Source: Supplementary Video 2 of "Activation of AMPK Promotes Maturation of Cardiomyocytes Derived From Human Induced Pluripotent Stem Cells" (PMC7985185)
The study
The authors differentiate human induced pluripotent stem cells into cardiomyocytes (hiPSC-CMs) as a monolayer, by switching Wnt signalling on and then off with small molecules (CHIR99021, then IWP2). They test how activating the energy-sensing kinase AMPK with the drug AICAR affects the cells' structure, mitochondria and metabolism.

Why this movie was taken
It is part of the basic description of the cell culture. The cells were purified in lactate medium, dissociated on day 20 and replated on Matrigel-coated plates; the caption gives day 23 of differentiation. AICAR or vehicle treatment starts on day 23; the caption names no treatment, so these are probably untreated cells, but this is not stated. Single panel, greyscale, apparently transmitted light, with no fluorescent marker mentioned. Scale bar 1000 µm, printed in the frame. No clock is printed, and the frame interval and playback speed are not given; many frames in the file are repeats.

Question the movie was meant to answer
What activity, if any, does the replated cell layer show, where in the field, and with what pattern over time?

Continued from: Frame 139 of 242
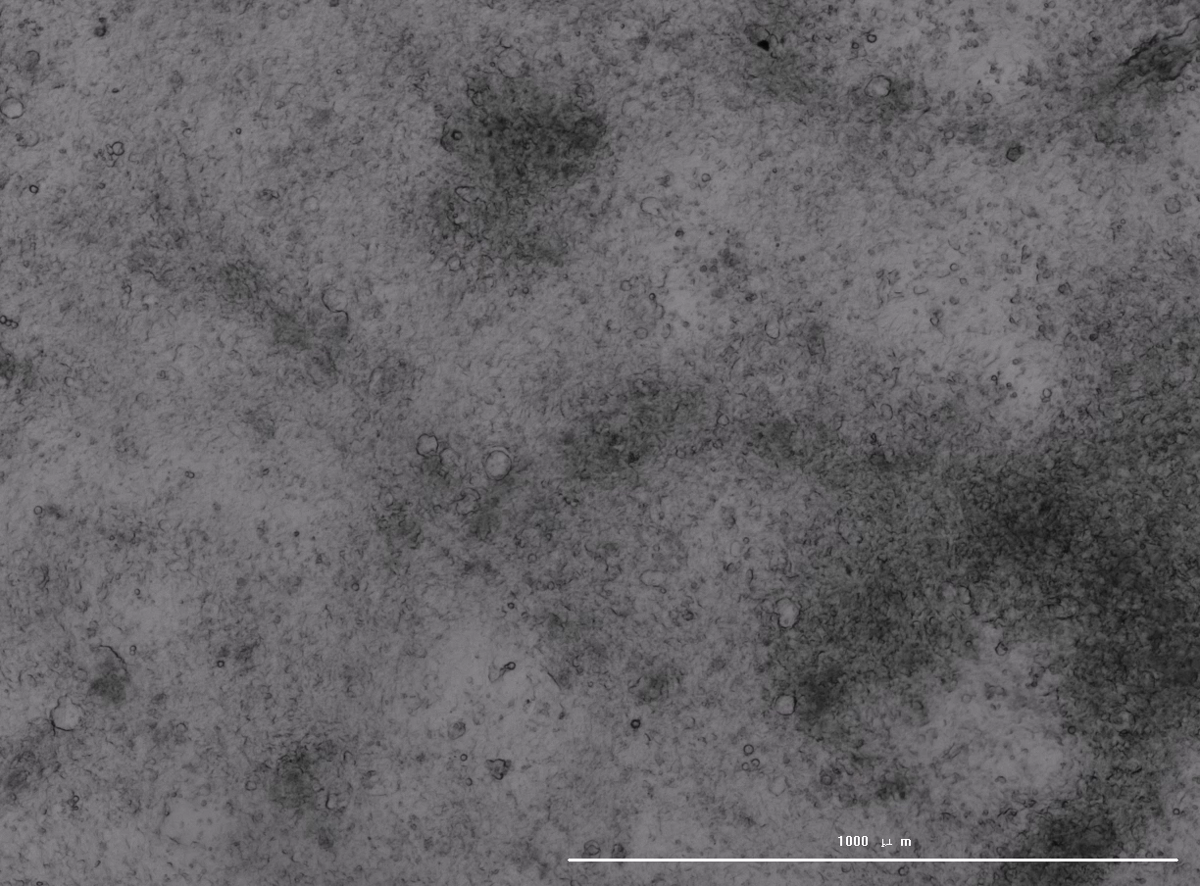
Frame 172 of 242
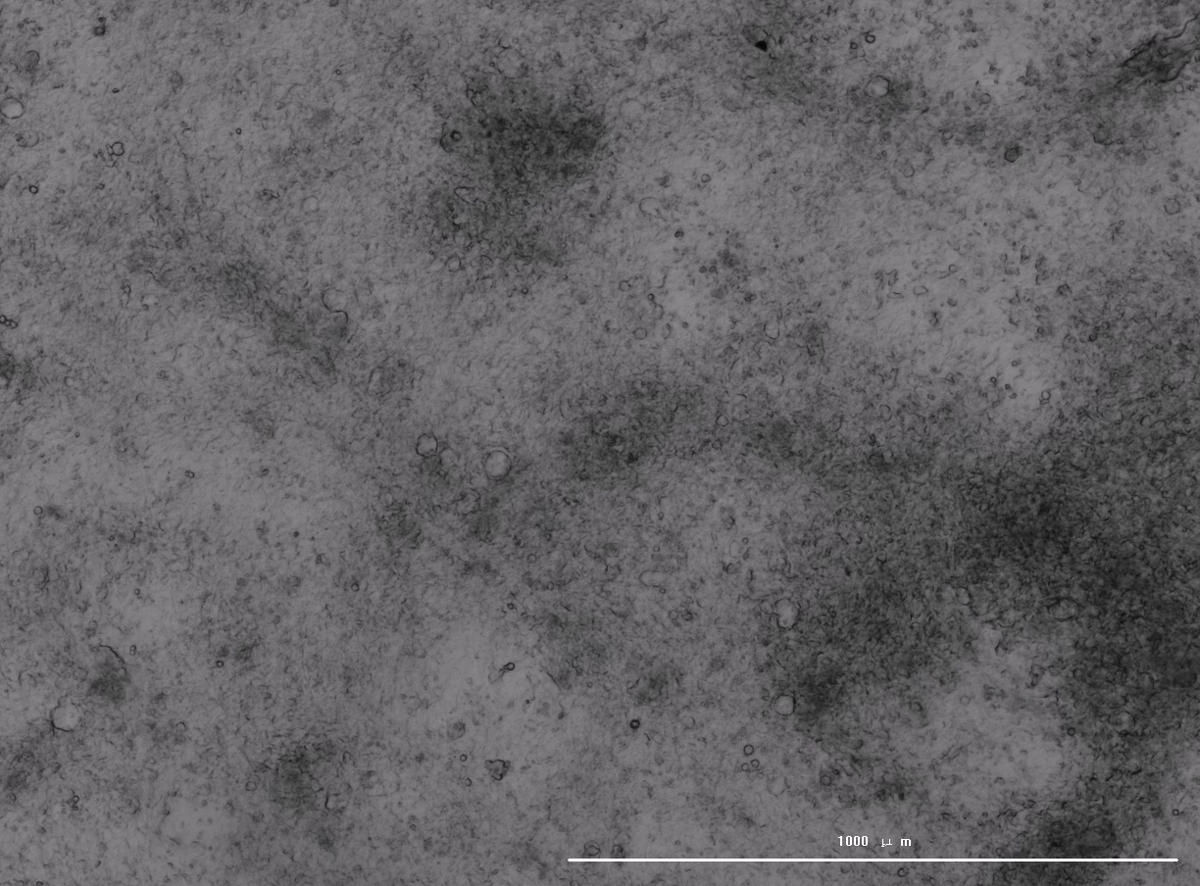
The sheet goes on beating without a change of rhythm, about three beats having passed since frame 139. The frame again falls just before a quick stroke, so the right half has slid about 2 to 3.5 micrometres toward the lower left, in the thin upper area and the crowded region alike. These offsets are moments of one repeating cycle, not cells creeping to one side.

The left side, whose cells move less, keeps the same period and follows the right by about the same fraction of a beat as before. It is therefore entrained, rather than beating as an independent island, and coupling between the two sides has held. The spacing of beats and the size of the excursion are steady, with no skipped beat seen.

Steady mechanical cycling implies that ATP supply is meeting the demand of myosin and the calcium pumps over this short stretch. That inference is indirect, because the movie measures neither energy nor calcium.

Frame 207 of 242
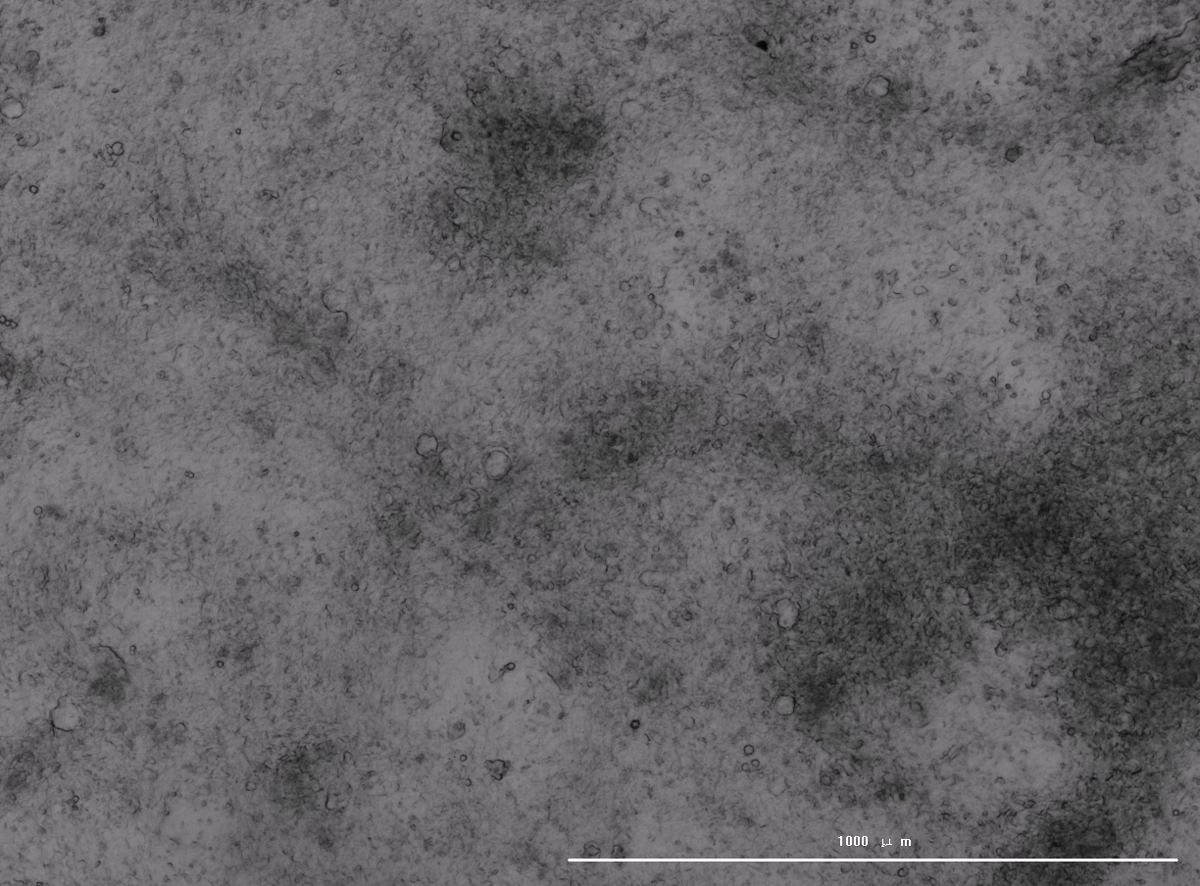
The sheet has beaten about three more times and is caught at nearly the same moment of its cycle, so cells across the field lie within about half a micrometre of their places at frame 172. This close match shows how completely each contraction is recovered: adhesions and junctions let the tissue strain by several micrometres and return it to the same position.

The match is not stillness. Between these two frames the bodies bordering the dense right-hand region travel about 2 micrometres in every beat, and the crowded cells and thin areas to their right travel 3 to 4. The clear-centred pair left of centre moves 2 to 3 micrometres. The dense border is therefore active or carried along, though it shifts less than the tissue beside it. Firm adhesion there, or neighbours pulling from both sides, could reduce its movement. Force cannot be separated from stiffness without knowing what each cell generates.

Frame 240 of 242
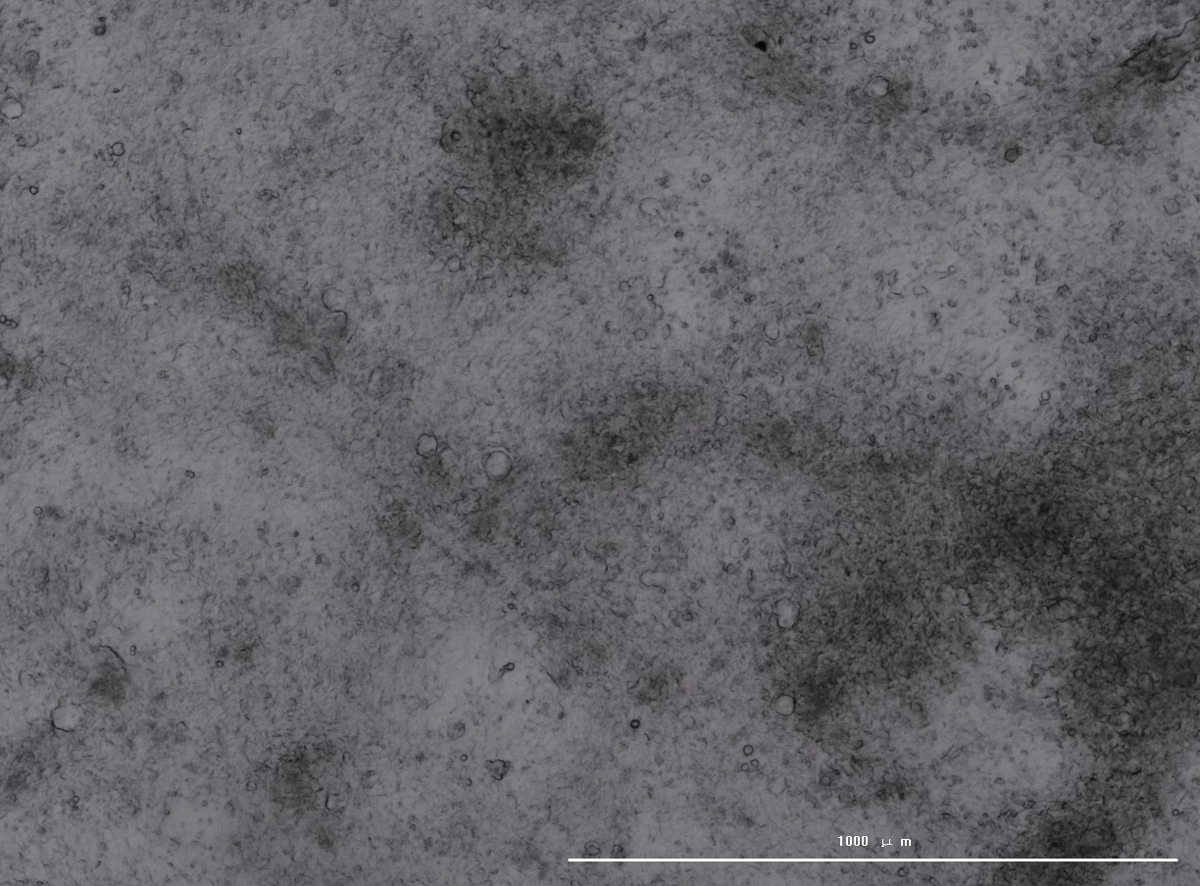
The cardiomyocyte sheet ends the movie still beating, intact and attached, with about three more regular beats since frame 207. The frame falls a little earlier in the cycle than frame 207, so cells in the thin upper-right area lie about 1 to 2 micrometres farther toward the lower left, and one of the pair left of centre lies 1.4 micrometres to the right. The bodies at the dense border differ by half a micrometre or less.

The spacing of beats and the size of the excursion are as they were at the start, so the cells show no sign of slowing, fatigue or loss of coupling over the clip. The stroke still reaches the lower left about one seventh of a beat after the upper right. Calcium-triggered shortening followed by elastic recoil remains the best account of the movement. The pacemaker probably lies at or beyond the upper-right edge, but only voltage or calcium imaging with a known frame interval would show its site and rate.

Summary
The replated cardiomyocytes form one continuous sheet that beats spontaneously throughout the movie. In such cells depolarisation admits calcium, stored calcium is released and myosin shortens the cells; calcium removal then lets them relax. Those steps are known from other work, and here only tissue movement is visible.

The movement repeats about 21 times in 242 frames, once every 11 to 12 frames, with steady spacing and size. Each beat has a quick stroke, seen between frames 10 and 13, and a slower return. The right side moves about 3 to 5 micrometres over a full cycle, in crowded and thin areas alike, and the left about 1 to 3. Frames caught at the same moment of the beat, such as 172 and 207, match to within about half a micrometre in most places, so every contraction is recovered and the sheet neither creeps nor tears.

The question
The layer shows regular spontaneous beating across the whole field, strongest on the right, at a single rhythm. The quick stroke peaks first in the upper right and last in the lower left, about one seventh of a beat later, which fits excitation passing through a coupled sheet. Two limits remain. Each beat is caught in only three or four distinct pictures, so if the true beat were faster than the capture, the apparent order would reverse. No frame interval is given, so neither a rate nor a speed can be stated. No whole-clip looping was found. The quick stroke is probably contraction, but pacemaker site, voltage, calcium and force are not shown.

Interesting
First, the mechanical delay is long. Control hiPSC-cardiomyocyte monolayers conducted at about 9 to 11 centimetres per second when paced (PMC7844414), which would cross 2 millimetres in roughly 20 milliseconds. One seventh of a beat is longer than that at ordinary beating rates, so slow conduction, variable delay between excitation and shortening, or passive pulling probably contributes. I am confident of the gradient, less so of its cause. Voltage and motion recorded together would decide.

Second, left and right follow different time courses within the beat. Monolayers on rigid surfaces show such multiphasic motion although action potentials are the same, and it disappears on soft hydrogel (PMC9299844). I am fairly sure of the difference here. Replating the same cells on a soft gel would test the cause.

Third, the movement is small beside that of the day 8 culture in the companion movie, where parts of the sheet shift by tens of micrometres. Firmer attachment after replating, or less tissue pulling together, could explain this, but the dishes differ in age and density. Traction-force imaging at both stages would separate force from attachment.

